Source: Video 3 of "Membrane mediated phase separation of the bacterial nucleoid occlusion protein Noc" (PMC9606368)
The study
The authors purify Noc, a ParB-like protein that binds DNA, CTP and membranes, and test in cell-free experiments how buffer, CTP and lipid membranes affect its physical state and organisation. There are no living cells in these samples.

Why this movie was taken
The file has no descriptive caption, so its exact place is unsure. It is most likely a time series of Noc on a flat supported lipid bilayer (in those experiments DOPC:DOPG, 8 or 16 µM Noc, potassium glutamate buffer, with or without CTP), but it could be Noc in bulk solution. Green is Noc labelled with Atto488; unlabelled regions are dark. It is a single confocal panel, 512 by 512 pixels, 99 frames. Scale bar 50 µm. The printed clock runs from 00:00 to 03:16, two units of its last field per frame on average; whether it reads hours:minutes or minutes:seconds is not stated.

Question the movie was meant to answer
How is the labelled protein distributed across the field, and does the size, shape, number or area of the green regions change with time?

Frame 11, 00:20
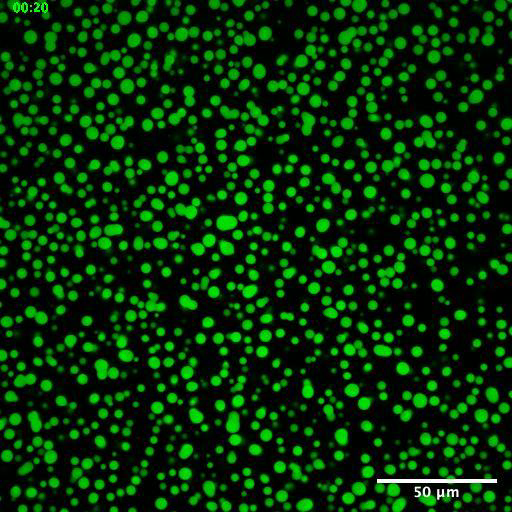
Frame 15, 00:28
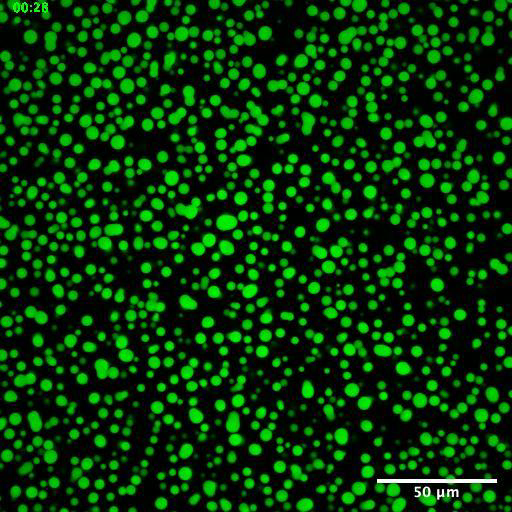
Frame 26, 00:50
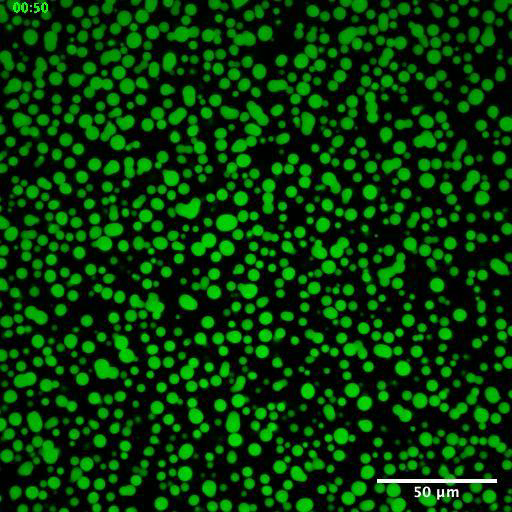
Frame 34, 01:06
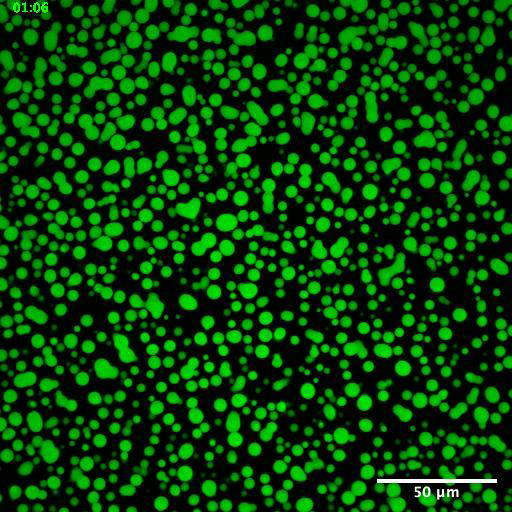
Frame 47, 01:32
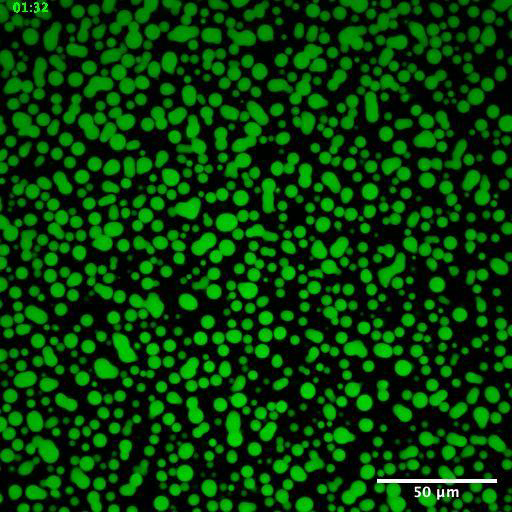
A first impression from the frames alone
Small appendages are absorbed early in the movie but persist late. Seen: the early pear draws in its cap and is nearly round within about 15 frames. A small droplet that joins the lower end of an elongated body around frames 71 to 75 still projects as a notched foot at frame 99, and the oval's tail does not drain. The notes' size-matched comparison also gave much slower loss of elongation late. Inference: Noc becomes more viscous with age, or its grip on the surface strengthens. Ageing would slow every length scale, including new necks; pinning would spare necks but freeze outlines. The movie may be able to separate these by comparing neck-opening times of new contacts at different ages.

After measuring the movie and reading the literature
Joined droplets round up less as film proceeds
In this film of protein droplets on a surface, droplets that touch late merge less completely than those that touch early, but whether the protein stiffens, the surface holds the droplets, or the kind of contact simply changes cannot be told from the film.

The tests that would name a cause (FRAP, droplet height, fresh droplets on an aged field) cannot be run on these files, and the measurements that try to stand in for them disagree. What is shown is a slowing; its cause is untested.

The Noc droplets sit almost still while coverage rises from 17% to 41%. The reader's two examples are real but not comparable. The early pear is a cap that appeared one frame before joining at frame 5; it drains at nearly constant area with a time constant of 8 frames. The late foot is two droplets that had been in place for tens of frames, and its notch is still filling slowly.

Across the field, 105 unions of separate droplets show the neck ten frames after contact falling from 0.49 of parent width early (37 unions) to 0.25 late (14), after size adjustment and in the in-focus centre too. A stricter set of isolated mergers gave no resolvable slope, and four late near-equal pairs did not show it. Blur and drift are unlikely causes.

Stiffening is one reading, but the mix of events also changes. Fresh small caps rounded quickly in 17 of 34 cases and settled unions in 0 of at most 83. Droplets also grow about 10% in area per ten frames early and almost nothing late; by hand arithmetic, not simulation, growth about fixed centres could give about half of the neck trend. One cap at frame 49 drained into an old, smaller body as fast as the pear, which argues against complete hardening by then.

Several results go against that reading. Only 2 of 7 fresh caps after frame 30 were fast, and fresh caps slow with the clock. Within any one clock window, fresh and settled caps do not differ significantly (p=0.076, 0.093, 0.45), and neck opening follows clock rather than parent age when both are fitted. Some early appendages never drained and one late fresh cap did not. Body size is the strongest single correlate of rounding rate.

The reader's proposed separation, that pinning spares necks, does not work here: these necks are several pixels wide and belong to droplets probably resting on the surface, so grip could slow them too (inference).

The source paper reports fusion, rounding and coverage, with no fusion times or ageing found in what was read. What is left as new is a measured slowing in one movie. I lean, at 0.45, towards a change in the kind of union and slower growth, with some stiffening or anchoring that cannot be told apart.

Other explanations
A. Noc stiffens with age. For: neck opening and whole-body rounding both slow, clock beats parent age for necks, and fresh caps slow too. Against: one cap at frame 49 drains into a body visible from the start with tau 8.3 frames, equal to the pear's 8.1, but that is 1 event on a smaller body (78 against about 125 px2), and only 2 of 7 fresh caps after frame 30 were fast. About 0.3.
B. Growing surface grip or contact-line pinning. For: drift falls; settled unions relax little. Against: no height or contact-angle data; at least one late fresh cap did not drain; parent age adds nothing to clock for necks. About 0.25 and not separable from A here.
C. Size selection: later bodies are larger. For: rounding rate correlates most strongly with body size (rho -0.57; coefficient on ln A0 -1.84 [-3.17,-0.56]). Against: the neck trend survives size adjustment. A real contributor.
D. Blur, drift or thresholding. Unlikely as main cause.
E. Kissing without fusion. 5 of 105 re-separated at threshold 0.5 and 9 of 106 at 0.6; median late necks drop to zero at some lags, so it contributes to the late window.
A and B may act together with the preferred reading, so these are not exclusive.

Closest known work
Nearest opened: PMC9606368, the source paper. Same movie and protein; reports fusion, rounding and coverage. Left as new: a measured fall in neck opening over the movie (105 unions), with no established cause.
PMC8315427 (opened by keyword): review of condensate-membrane wetting; passages found cover budding and contact angles, not slowing of coalescence on flat bilayers.
Not opened, abstract openings only: PMC8514506 (shear relaxation governs condensate fusion; other proteins, no surface, no age series seen), PMC11788481 (simulated arrested coalescence; no membrane), both; PMC12376574 (DNA condensates wetting supported bilayers).
From memory, untested: slowing of condensate fusion with age, and pinning of sessile drops, are well known in general.

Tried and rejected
First event detector timed out. Strictly isolated mergers gave few late events and inconclusive slopes. Separating clock from settling age failed: necks favour clock; appendage rounding by rank partials favours cap age (cap age given clock -0.30, p=0.007; clock given cap age -0.17, p=0.12); the log-rate model resolves neither. Settled unions slow only weakly with clock: lag 5 rho 0.17, p=0.12; lag 10 rho 0.26, p=0.04; small settled caps p=0.22, large p=0.013. Parent ages are censored at frame 1, and cap events were not de-duplicated. A candidate late snowman at x199,y393 was dropped as part of the elongated body's upper end. Video 2 was not quantified.

